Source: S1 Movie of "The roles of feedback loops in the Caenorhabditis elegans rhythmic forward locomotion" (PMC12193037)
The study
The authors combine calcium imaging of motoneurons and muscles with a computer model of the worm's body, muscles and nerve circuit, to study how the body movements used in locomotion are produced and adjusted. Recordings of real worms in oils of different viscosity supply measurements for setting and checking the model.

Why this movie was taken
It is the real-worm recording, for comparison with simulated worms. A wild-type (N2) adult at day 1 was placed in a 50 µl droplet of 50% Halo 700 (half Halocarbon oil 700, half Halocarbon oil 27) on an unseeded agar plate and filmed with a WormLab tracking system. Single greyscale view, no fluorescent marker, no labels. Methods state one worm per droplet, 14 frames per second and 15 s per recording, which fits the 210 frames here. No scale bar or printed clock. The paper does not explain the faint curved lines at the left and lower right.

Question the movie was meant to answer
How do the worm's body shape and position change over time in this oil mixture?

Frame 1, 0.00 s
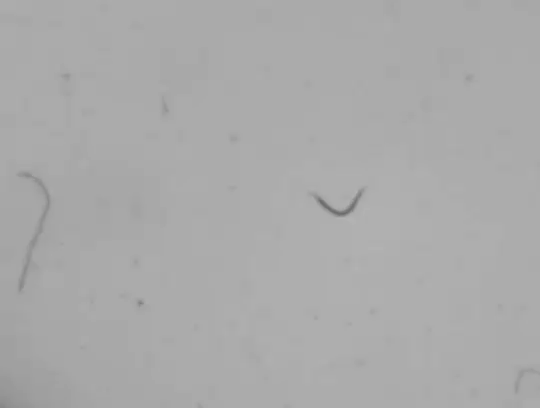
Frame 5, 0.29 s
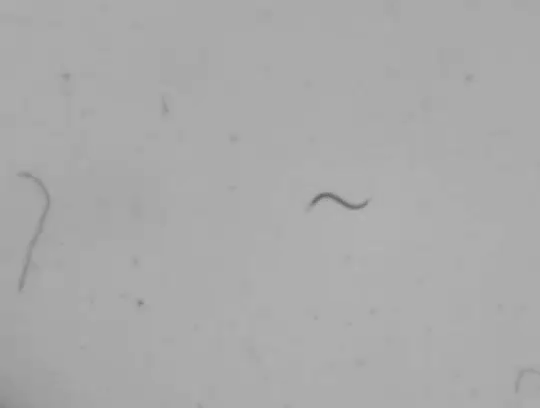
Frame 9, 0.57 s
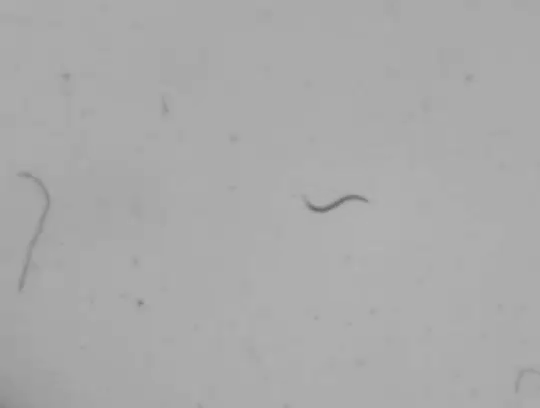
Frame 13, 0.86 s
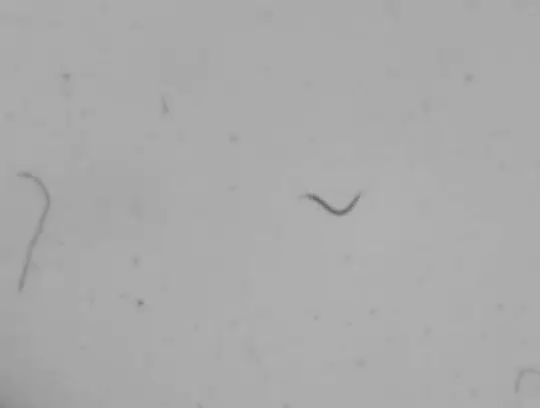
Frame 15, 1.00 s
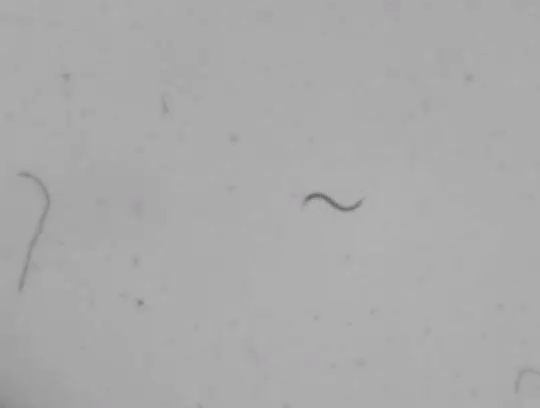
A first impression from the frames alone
Worm shifts toward a more crawling-like gait within 15 s while slip stays swimming-like. Seen: cycles lengthen from about 0.8-0.86 s to about 1.15 s and the wave shortens from about 1.2 to 1.05-1.1 body lengths. Curvature gathers into tight L-shaped bends with straight flanks (13.71, 15.00 s), unlike the rounder bends at 0.79 and 1.65 s. Known: slower rhythm and shorter wavelength together are expected when load rises. Here, however, advance per undulation is about 0.1 body lengths late, much as early, so the body has not gained clear grip. Inference: the gait setting may drift along the swim-crawl range without a large change in the ratio of sideways to lengthwise drag, for example through falling AVB or modulatory drive or adapting stretch feedback. A uniform viscosity rise would leave the stride of a given wave shape unchanged, so load is not excluded. A model given one fixed viscosity and steady drive would not show this drift.

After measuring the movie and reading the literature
One swimming worm slows around a gentle turn
In the one recording available, a worm in thick oil slowed its bending rhythm by about a quarter within 15 seconds, around the time it began a gentle turn; its body wave and stride dipped and then largely recovered, so a lasting shift towards crawling is not shown, and the cause is untested.

Only one real worm can be counted, and one slowing event. Nobody measured its depth, the droplet edge, fluid flow or its neurons, so cause is untested.

The slowing is seen clearly. All seven cycles 1-7 last 0.77-0.95 s and all six cycles 10-15 last 1.08-1.21 s, at seven body positions. Both half-cycles lengthen. A step and a ramp fit equally well.

The rest of the proposed drift towards crawling is weaker. Wavelength is 1.05 body lengths early, falls to about 0.9 in cycles 10-12 and returns to 0.96-1.03. The end is still slightly below the start (0.99 against 1.05, p=0.07), and all later cycles together are shorter (p=0.01, uncorrected), so a small lasting change is possible. Frequency and wavelength correlate over the whole movie (r=0.57), in favour of the first reader, but not positively within the first seven cycles. Curvature amplitude and stride dip and recover; peak curvature ends a little higher.

The first reader missed a turn. Heading is flat until about 8 s and then swings 45-58 degrees as curvature becomes one-sided. The L-shaped late postures are at least partly a wave added to this bias (inference). Slowing begins about 2 s earlier than the turn.

Does grip change? The ratio of advance to body shape, expressed as an effective drag anisotropy, stays within about 5% across the movie in each midline treatment, though its value runs from 1.75 to 2.47 depending on the uncertain body tips. The same fit separates known values in synthetic swimmers. But free-swimming drag predicts only about half the turn in every treatment, and with the full midline it misses the within-cycle yaw. I therefore cannot claim that slip or load was constant; a nearby boundary, flow or out-of-plane motion remains open. Constant image width and darkness are weak evidence against a depth change.

My reading is a short-term change of pace with a shallow turn, at about 55%. Earlier work on crawling worms describes abrupt changes of wave parameters and fluctuating phase speed, so this is one more case, in oil.

The source paper gives per-oil averages and a 1 Hz, 126 um/s target; Figs 1-4 and the supplements opened do not show time within a recording, and S1 Fig was unavailable. This worm averages 1.01 Hz, close to the target, yet single cycles range from 0.83 to 1.29 Hz. The usable simulated worm keeps a steady cycle.

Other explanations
1. Outside influence: nearing agar or droplet edge, flow, or out-of-plane motion, with higher load (about 25%). For: half of the turn is unexplained by free-swimming drag; load is known to slow the rhythm. Against: image width 4.94-5.07 px and darkness 58.6-60.6 show no focus change, a weak test of depth; recovery of amplitude and stride; steady effective anisotropy. A uniform viscosity rise leaves anisotropy unchanged, so is not excluded.
2. Lasting internal drift along the swim-crawl range (about 12%). For: frequency and wavelength correlate over all cycles (r=0.57, p=0.03) and within cycles 8-15 (r=0.69, p=0.06); end wavelength 0.99 against 1.05. Against: within cycles 1-7 r=-0.72 (p=0.07); wavelength minimum is in mid-movie.
3. Fatigue or decline after transfer (about 5%). For: low late frequency. Against: amplitude and stride recover.
4. Timing, tracking or compression artefact (about 3%). One phase-step outlier, frame 1-2; colour change at frame 16 precedes the slowing; synthetic controls recover known waves.

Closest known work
Nearest: PMC3391229 (opened): crawling trails are piecewise harmonic, with abrupt irregular jumps of amplitude, wavevector and phase, and it cites earlier work modelling shallow turns by sudden changes in wavelength and amplitude. Same: wave parameters change around a shallow turn. Left as new: one instance in viscous oil in which frequency stays low while amplitude and stride recover.
PMC2276863 (opened): phase velocity fluctuates and a near-constant curvature mode accompanies gradual turns, on agar.
PMC8560089 (opened): higher viscosity lowers frequency and raises curvature amplitude; viscosity was imposed.
PMC4277086 (opened): reviews gradual fall of wavelength and frequency with load; comparison between media.
PMC9637769 (opened): frequency changes over tens of seconds as worms cross dextran viscosities; imposed.
PMC7819614, PMC6010301: steering; search openings only.

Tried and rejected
Duplicated or dropped frames: no duplicates; one outlier step at frame 1-2. Focus change: none seen. Zero-crossing asymmetry (one posterior half-cycle 0.47-0.55 to 0.69-0.87 s): largely curvature bias, as extrema show both halves slow. Wavelength dip as bias artefact: rejected by synthetic waves. Drag model as an explanation of turning: failed; my first statement of constant grip is narrowed to a steady stride-to-shape ratio. S3 as a frequency control: rejected. Ten searches found no within-recording gait shift in one oil; the search covers only titles and abstracts of open papers.

